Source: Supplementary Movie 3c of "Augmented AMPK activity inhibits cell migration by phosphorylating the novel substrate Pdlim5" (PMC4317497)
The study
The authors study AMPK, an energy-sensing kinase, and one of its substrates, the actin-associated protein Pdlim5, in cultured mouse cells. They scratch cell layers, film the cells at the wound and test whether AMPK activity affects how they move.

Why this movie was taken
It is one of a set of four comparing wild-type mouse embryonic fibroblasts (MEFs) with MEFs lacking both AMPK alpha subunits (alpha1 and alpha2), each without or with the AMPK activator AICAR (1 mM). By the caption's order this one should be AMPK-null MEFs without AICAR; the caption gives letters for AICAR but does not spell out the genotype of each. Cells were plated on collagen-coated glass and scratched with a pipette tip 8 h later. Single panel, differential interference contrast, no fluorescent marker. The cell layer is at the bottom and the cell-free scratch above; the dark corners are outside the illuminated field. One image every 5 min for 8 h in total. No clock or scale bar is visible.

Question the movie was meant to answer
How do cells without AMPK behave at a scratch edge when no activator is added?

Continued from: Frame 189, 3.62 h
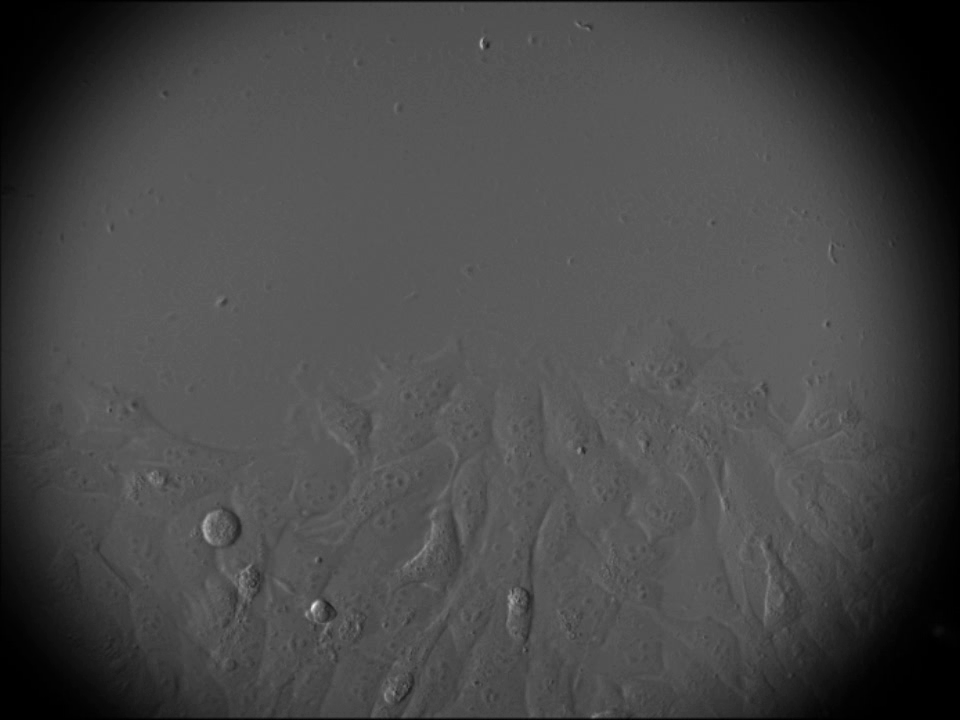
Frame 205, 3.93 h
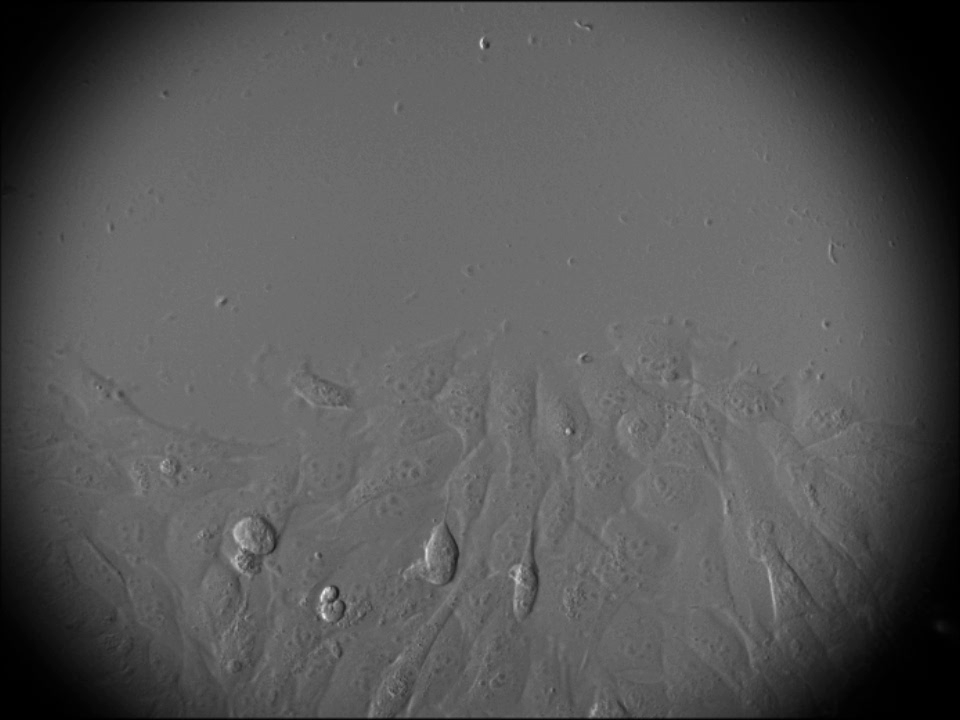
The granular edge cell beside the central leader now completes the step it was preparing: its rear lets go and its body moves into the bay. Its narrow tail, still held by the layer at 3.62 h, is drawn in, and by 3.93 h the cell is a thick, compact spindle behind a faint sheet. Myosin II has probably pulled the body forward as rear adhesions failed. If AMPK is absent, rear release still works here, though the foremost cell's nucleus stays nearly in place.

The third contracting cell stays triangular to 3.84 h, then becomes a smooth teardrop with a short side stub, making mitotic entry more likely. The earlier mitotic sphere is still undivided and slides against a granular neighbour, as a weakly attached cell could.

The small dying body blebs again, its lobes increasing from two at 3.72 h to three. The repeated blebbing without division or respreading probably marks apoptosis, though no death marker is present.

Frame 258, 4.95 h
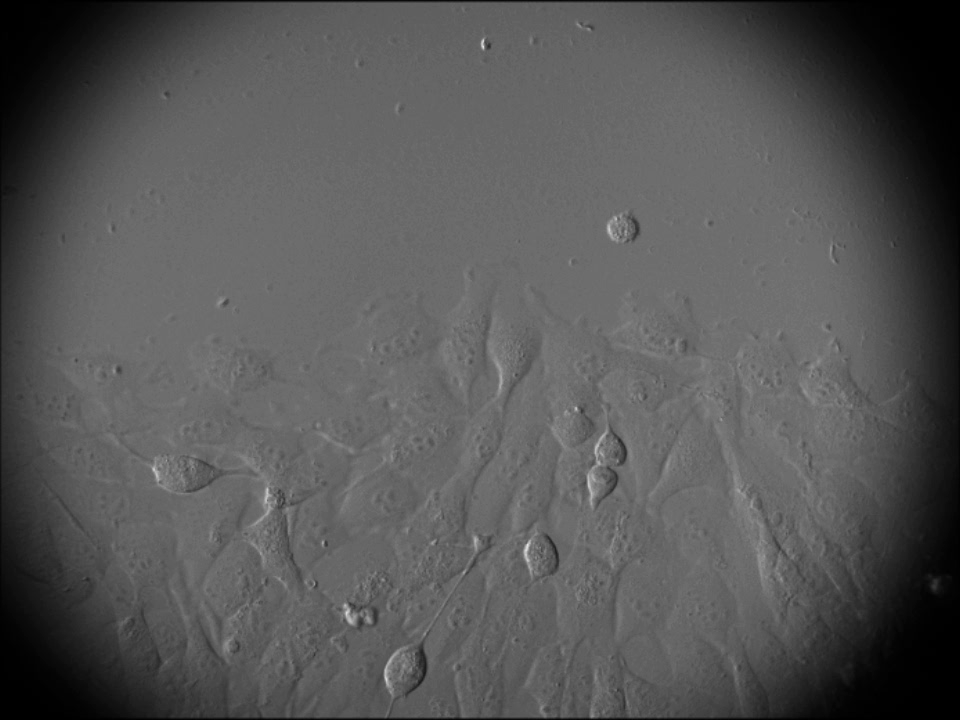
Mitosis and migration now proceed together, with five cells behind the front dividing. The third contracting cell forms two daughters by 4.11 h and respreads by 4.28 h. A cell near the front contracts, rounds and splits between 4.28 and 4.61 h, a cell at the layer's deep margin does the same by 4.72 h, and the front cell's neighbour follows by 4.95 h. The long-lived sphere elongates at 4.61 h and cleaves by 4.78 h, over 1.5 h after rounding; chromosome attachment was probably slow to satisfy its spindle checkpoint. By 4.95 h its two halves look like one continuous sheet, so cleavage may have regressed, or two flat daughters may overlap. The other cells show that, if AMPK is absent, a long delay is not general. Deeper cells become ovals, one on a long tether, perhaps also entering mitosis.

At the front, two adjacent cells carry their bodies into the gap behind a shared peak, one stretched over a narrowing tail: genuine translocation, probably led by actin assembly with rear release lagging. The granular bay cell flattens and drifts along the edge, while the foremost cell gains little. A detached round cell crosses the gap far faster than its neighbours crawl, so it is probably carried by fluid and should not count as migration.

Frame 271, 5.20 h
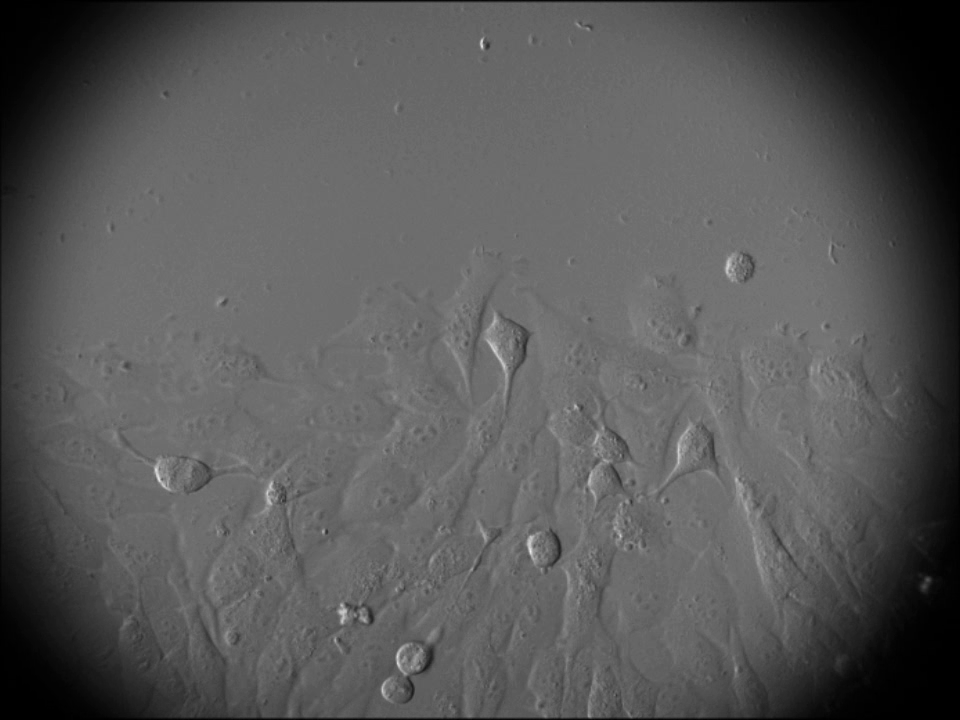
The deep oval cell on the long tether was in mitosis: it is still single at 5.09 h and forms two round daughters by 5.20 h, when most of its tether has gone. The rounded cell nearer the front becomes smoother but stays undivided, as does the oval held between two tails. The newest daughters near the front turn angular and grow short points, an early sign of respreading.

At the front, the two cells sharing a peak part. One keeps a broad sheet leading into the gap, while the cell on the narrow tail loses its sheet and contracts into a thick diamond, its body barely moving. Myosin II has probably outpaced its front adhesions while the rear still holds, so this is stalled crawling or the start of mitotic rounding. A flat triangular cell behind the edge contracts similarly, onto thin points.

If AMPK is absent, division continues, and possible mitotic entry may briefly remove a leader from migration. Overall, the front gains little.

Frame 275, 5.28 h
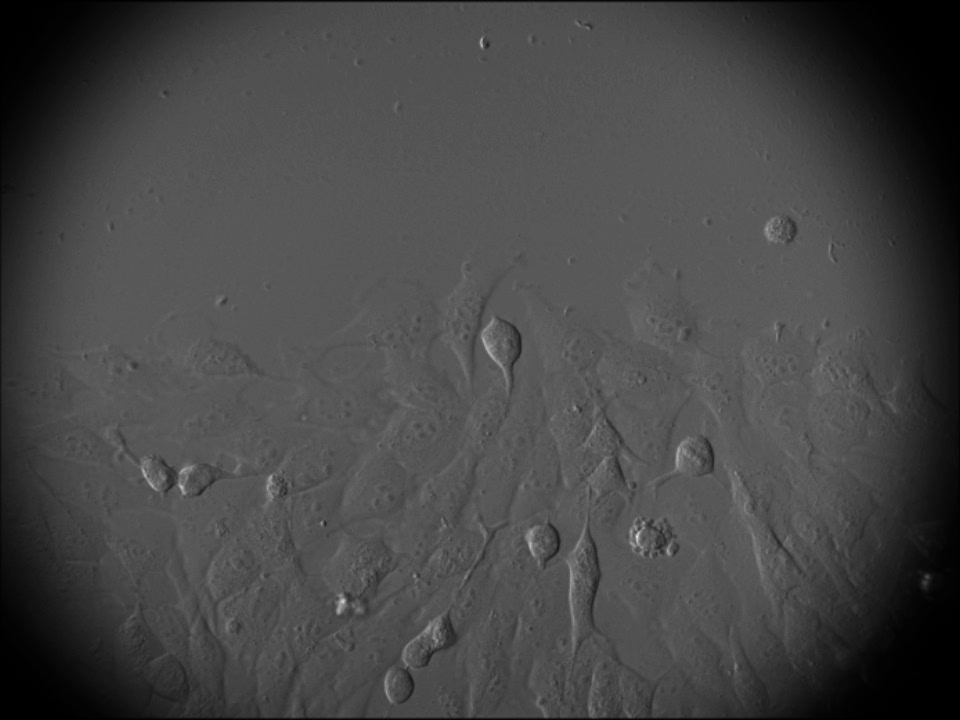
The leader that stalled is most likely entering mitosis: its diamond-shaped body becomes a smooth teardrop, still held by its tail. The triangular cell behind the edge also rounds, with thin points left at its base and a faint band across its body that could be condensed chromosomes, though DIC cannot confirm this. The oval between two tails has divided, its daughters lying along the tail axis, as expected if remaining attachments helped orient the spindle. The newest daughters near the front become triangular and the gap-side deep daughter elongates, so both pairs are respreading. A flat cell deeper in the layer contracts into a thick spindle.

A granular cell among them thickens into a round core ringed by blebs. This is probably apoptosis: actomyosin contraction forces membrane out where it has detached from the cortex.

The remaining peak cell's sheet narrows into two arms and the front does not advance. In these presumed AMPK-null cells, rounding has probably taken one leader out of crawling for now.

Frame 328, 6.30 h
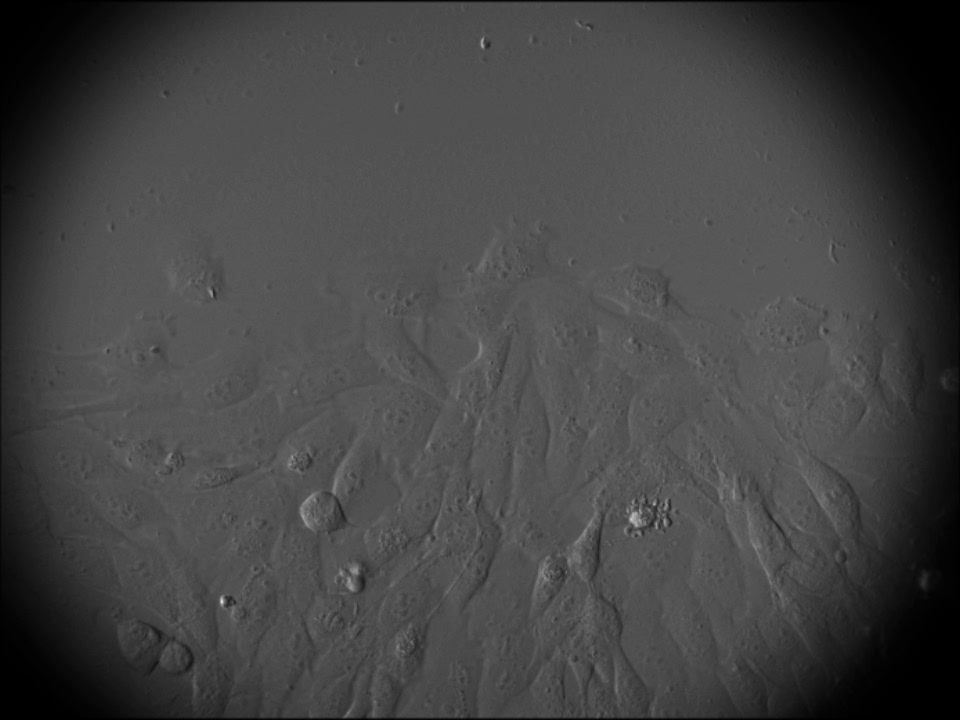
The stalled leader was indeed in mitosis, and division sidelined it only briefly. It splits along the gap-facing axis by 5.78 h, and its daughters lengthen by 5.96 h and are largely flat by 6.30 h. The banded cell divides by 5.63 h, which supports reading its band as a metaphase plate. Three deeper cells also divide by 5.78 h: the spindle, a cell that contracts beside the small dying body, and one at the layer's deep margin. By contrast, the rounded cell that was still undivided at 5.20 h flattens by 6.30 h as a single cell with a dark granular body over it. It may have left mitosis without dividing, or rounded while engulfing the dead body that lay on it earlier. Another cell behind the front is nearly spherical by 6.30 h.

The front keeps gaining ground. The peak cell carries its granular body forward behind a broad ragged sheet. The granular bay cell draws into a triangle, loses its tail by about 6.13 h and stands alone in the gap, showing that an edge cell can crawl without staying attached to the layer. Even the foremost cell shifts forward modestly. If AMPK is absent, these cells still migrate productively.

The dying cell's blebs spread away from its compact core, supporting apoptotic fragmentation.

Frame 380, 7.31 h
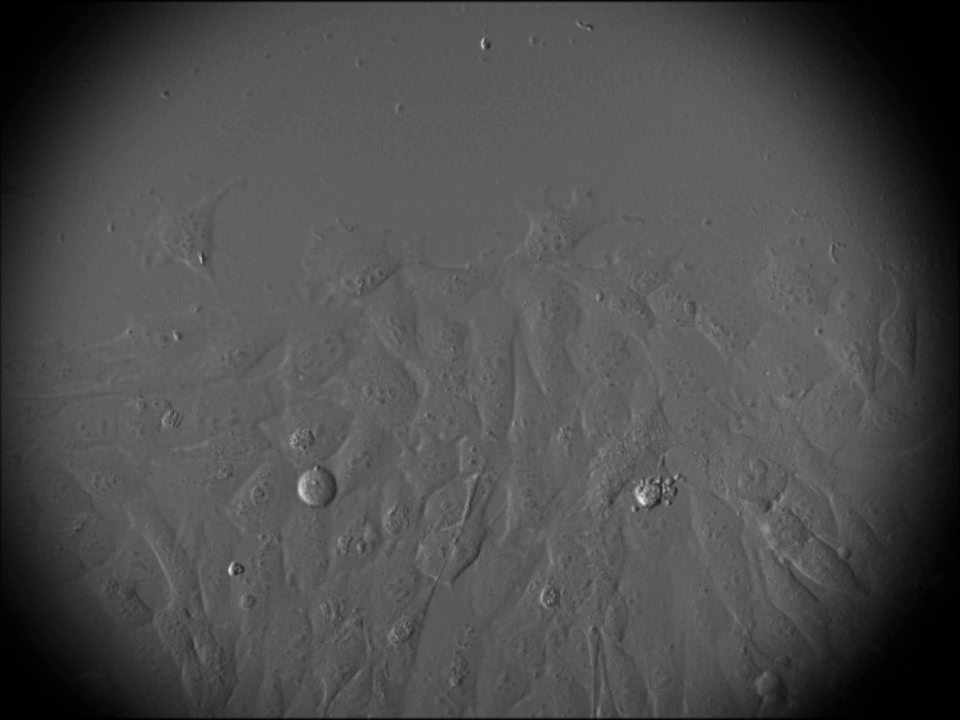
Leaders keep crawling while another edge cell pauses to divide. The lone cell carries its granular body further into the gap, changing from a compact patch into an angular form with long forward arms and a tapering rear, so loss of neighbour contact has not stopped its polarised movement. The peak cell leans sideways as a thick spindle by about 7.0 h, then spreads several pointed arms by 7.31 h; its nucleus follows, probably as actin-rich arms find new anchorage and myosin II pulls the body up. A neighbour at the front builds a broad ruffled lamella.

The dividing edge cell is the one that stood furthest ahead at the start. It contracts to a diamond by 6.48 h, is two-lobed by 6.63 h, forms round daughters by 6.80 h and is respreading by 6.98 h. Behind the front, a cell at the deep margin divides by 6.63 h, and a tethered spindle divides by 6.86 h along its own long axis without first becoming a sphere; persisting adhesions probably kept it elongated and guided its spindle. By contrast, the nearly spherical cell becomes a full sphere but remains undivided for at least an hour, perhaps held by its spindle checkpoint.

If AMPK is absent, migration and rapid division both persist. One apoptotic body loses its lobes, probably fragmenting.

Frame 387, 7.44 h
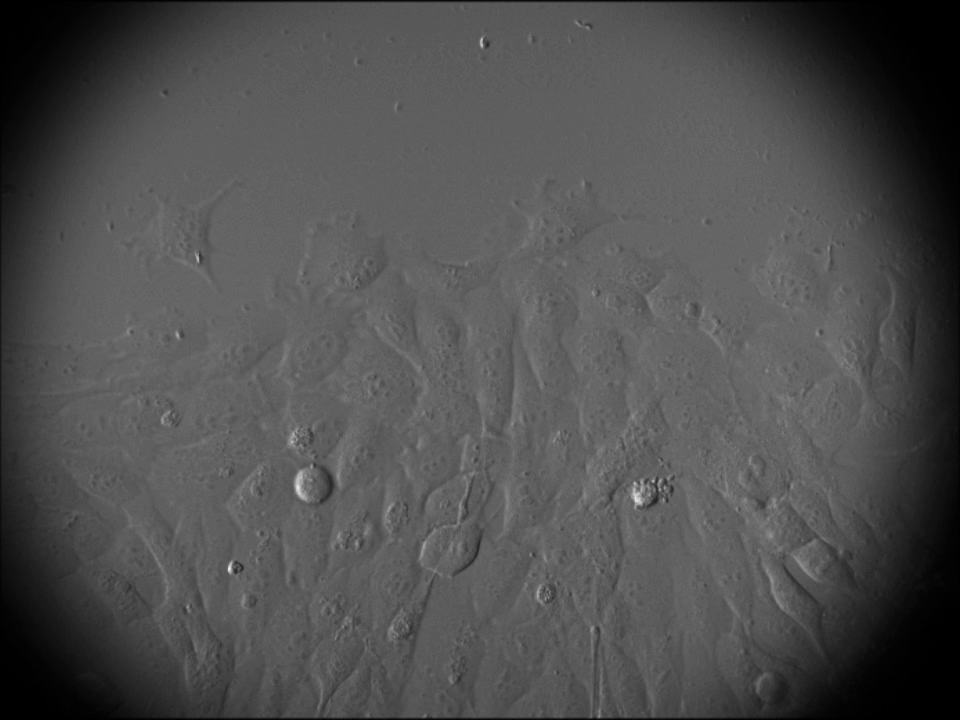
Two more cells deep in the layer are shedding spread area, probably to enter mitosis, while the sphere behind the front still has not divided. A flat, many-cornered cell with a thin strand across it is broad to 7.33 h; by 7.42 h its outline is a smooth, thicker oval, held by a tether at each end. As in the earlier mitotic cells, adhesions are probably releasing while cortical actomyosin tightens. Farther along the layer, a granular elongated cell shortens to a thick wedge and its neighbour becomes a teardrop with a long tail, though simple contraction could explain both.

At the front, the peak cell's body flattens and broadens, and a ruffled sheet partly fills the spaces between its arms, probably through new actin assembly between anchored points. A focus shift sharpens many edges, so faint sheets elsewhere are uncertain. The lone cell's body barely moves. Even if AMPK is absent, leaders keep remodelling protrusions, with little clear advance in these few minutes.

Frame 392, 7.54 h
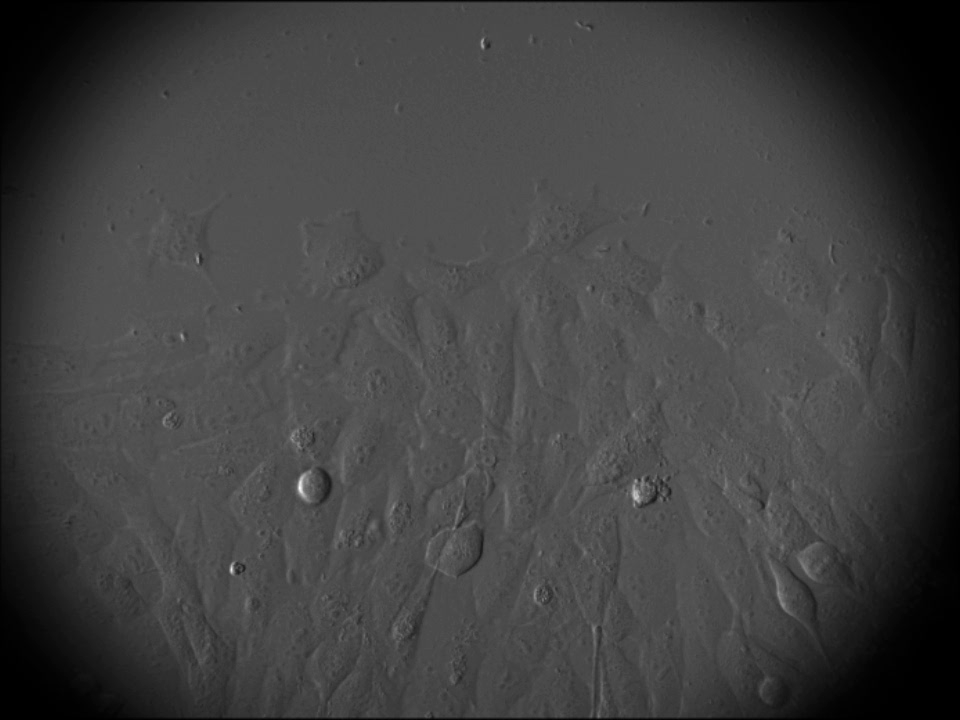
The two deep cells whose contraction was ambiguous at 7.44 h now look much more like cells entering mitosis. The granular wedge loses its flat, angular end and becomes a smooth, thick lemon shape, pointed where it is still attached. A faint band crosses its body and could be condensed chromosomes, as in the earlier banded cell that divided, though DIC cannot confirm this. Its neighbour gathers its cytoplasm into a smoother, swollen spindle but keeps its long tail. In both, cortical actomyosin is probably tightening while the strongest adhesions persist as tethers.

The cell with the strand across it becomes more compact but keeps its tethers. The long-rounded sphere looks at most slightly oval, too little to call anaphase, and has not divided.

At the front, the peak cell and the lone cell keep their pointed arms, and their bodies barely move. If AMPK is absent, mitotic rounding proceeds here without it, while leaders pause between advances.

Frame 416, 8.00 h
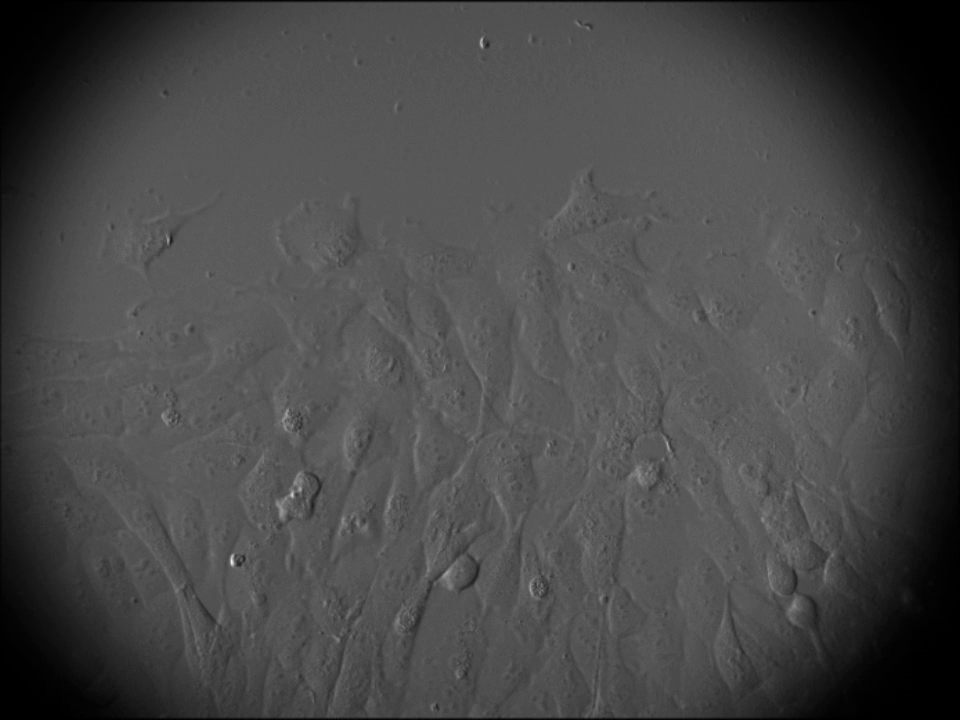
All four cells followed through late mitotic rounding divide before the movie ends. The long-delayed sphere and the cell with a strand are paired daughters by 7.69 h. The banded cell divides by 7.77 h, supporting its band as a metaphase plate, and its tailed neighbour by 7.92 h along the tail axis, as attachment-guided spindle orientation predicts. The sphere's daughters become lobed and irregular, probably through cortical blebbing, and by 8.00 h they press so closely that their separation is unclear; one daughter of the strand cell flattens while its sister stays thick.

The apoptotic cell loses most of its bleb ring, and a clear, round space appears beside it. This may be a membrane blister, but engulfment or a gap between neighbours is possible.

At the front, the peak cell draws its body forward and sideways behind a new pointed arm, and another leader spreads a rounded, ruffled lamella. The lone cell shifts mainly along the edge. If AMPK is absent, crawling and division persist for 8 h and have carried the edge across about half of the visible gap; a specific defect requires the wild-type comparison.

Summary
These fibroblasts, presumed AMPK-null, close a scratch by stepwise crawling. Actin-driven sheets probably protrude and anchor to collagen, then myosin II pulls the body forward and frees the rear. Thin sheets fill the recesses by 1.02 h, and a bay cell spreads, contracts and loses its tail between 1.81 and 2.14 h. Single leaders alternate such steps with pauses, when protrusions and tension change while the nucleus barely moves. Because they are out of step, the front as a whole is steadier: it gains only about 4% of the visible gap in the first 1.5 h, moves fastest at about 1.9–2.8 h, then continues at roughly 6–7% per hour. By 8.00 h it has crossed about half the visible gap.

Division runs alongside. Cells contract onto their strongest attachments, round, cleave and respread, at 1.14 and 1.70 h and then often from about 4.05 h. Two leaders leave crawling to divide: one by 5.78 h, with daughters flat by 6.30 h, and the originally foremost cell by 6.80 h. At least two cells bleb and probably die.

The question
If these are AMPK-null cells, they still protrude toward the gap, release their rears, move their bodies and advance the edge without activator. Comparing 0.00 h with 8.00 h shows the net advance, 1.81–2.14 h a crawling cycle, and 6.13–7.31 h a lone cell crawling with pointed arms and a tapering rear.

The companion movies suggest what is lost. Without AICAR, the wild-type edge covers most or all of the visible gap in 8 h, about twice this distance, behind broad ruffled lamellae. With AICAR, the wild-type edge advances about half as far or less and leaves a hole. Null cells with AICAR advance about as far as these. So AICAR slows the wild-type field but not the null field, as expected if it acts through AMPK. In vascular smooth muscle cells, AMPK phosphorylates Pdlim5 on Ser177 and restrains Rac1–Arp2/3 (PMC8342753). Loss of that brake alone would not predict slow null cells, so AMPK may also support migration in another way, or the two lines may differ otherwise. Each condition is one field, genotype is inferred from caption order, Pdlim5 and actin are unlabelled, and faint sheets vary with focus. The file holds 72 distinct images; at the stated 5 min spacing they would span about 6 h, so all durations and rates carry that uncertainty.

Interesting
First, divisions cluster late: two before 4 h, then about nineteen. The wild-type field without AICAR is also skewed, less strongly, with about four before 4 h and most others after 5.8 h, so replating or wounding may partly synchronise both genotypes. The growing number of cells in view adds to the rise. I am confident of the clustering here, but not its cause. Test by scoring several fields with a FUCCI cell-cycle reporter, in scratched and unscratched layers of both genotypes.

Second, two cells stayed round for well over an hour before cleaving (about 3.05–4.78 h and 6.30–7.69 h), while others divided within about 20 minutes of rounding. Both ended unclearly: the first pair came to look like one continuous sheet by 4.95 h, and the second was lobed and tightly pressed at 8.00 h. A further cell stayed rounded and then flattened without dividing by 6.30 h. A slow spindle checkpoint and failed cytokinesis could explain these, but any link to AMPK is a guess. Test with labelled histone, tubulin and membrane, an Mps1 inhibitor, and AMPK re-expression.

Third, some cells divide along their remaining tethers (5.28, 6.86 and 7.92 h), and daughters often respread along that axis. In other cultured cells, the interphase axis can guide the spindle, which has been attributed partly to retained adhesions and retraction fibres (PMC7521479), so tethers may place daughters relative to the gap. Confidence is moderate, from few cells. Test with micropatterned collagen, or by cutting tethers with a laser before anaphase.

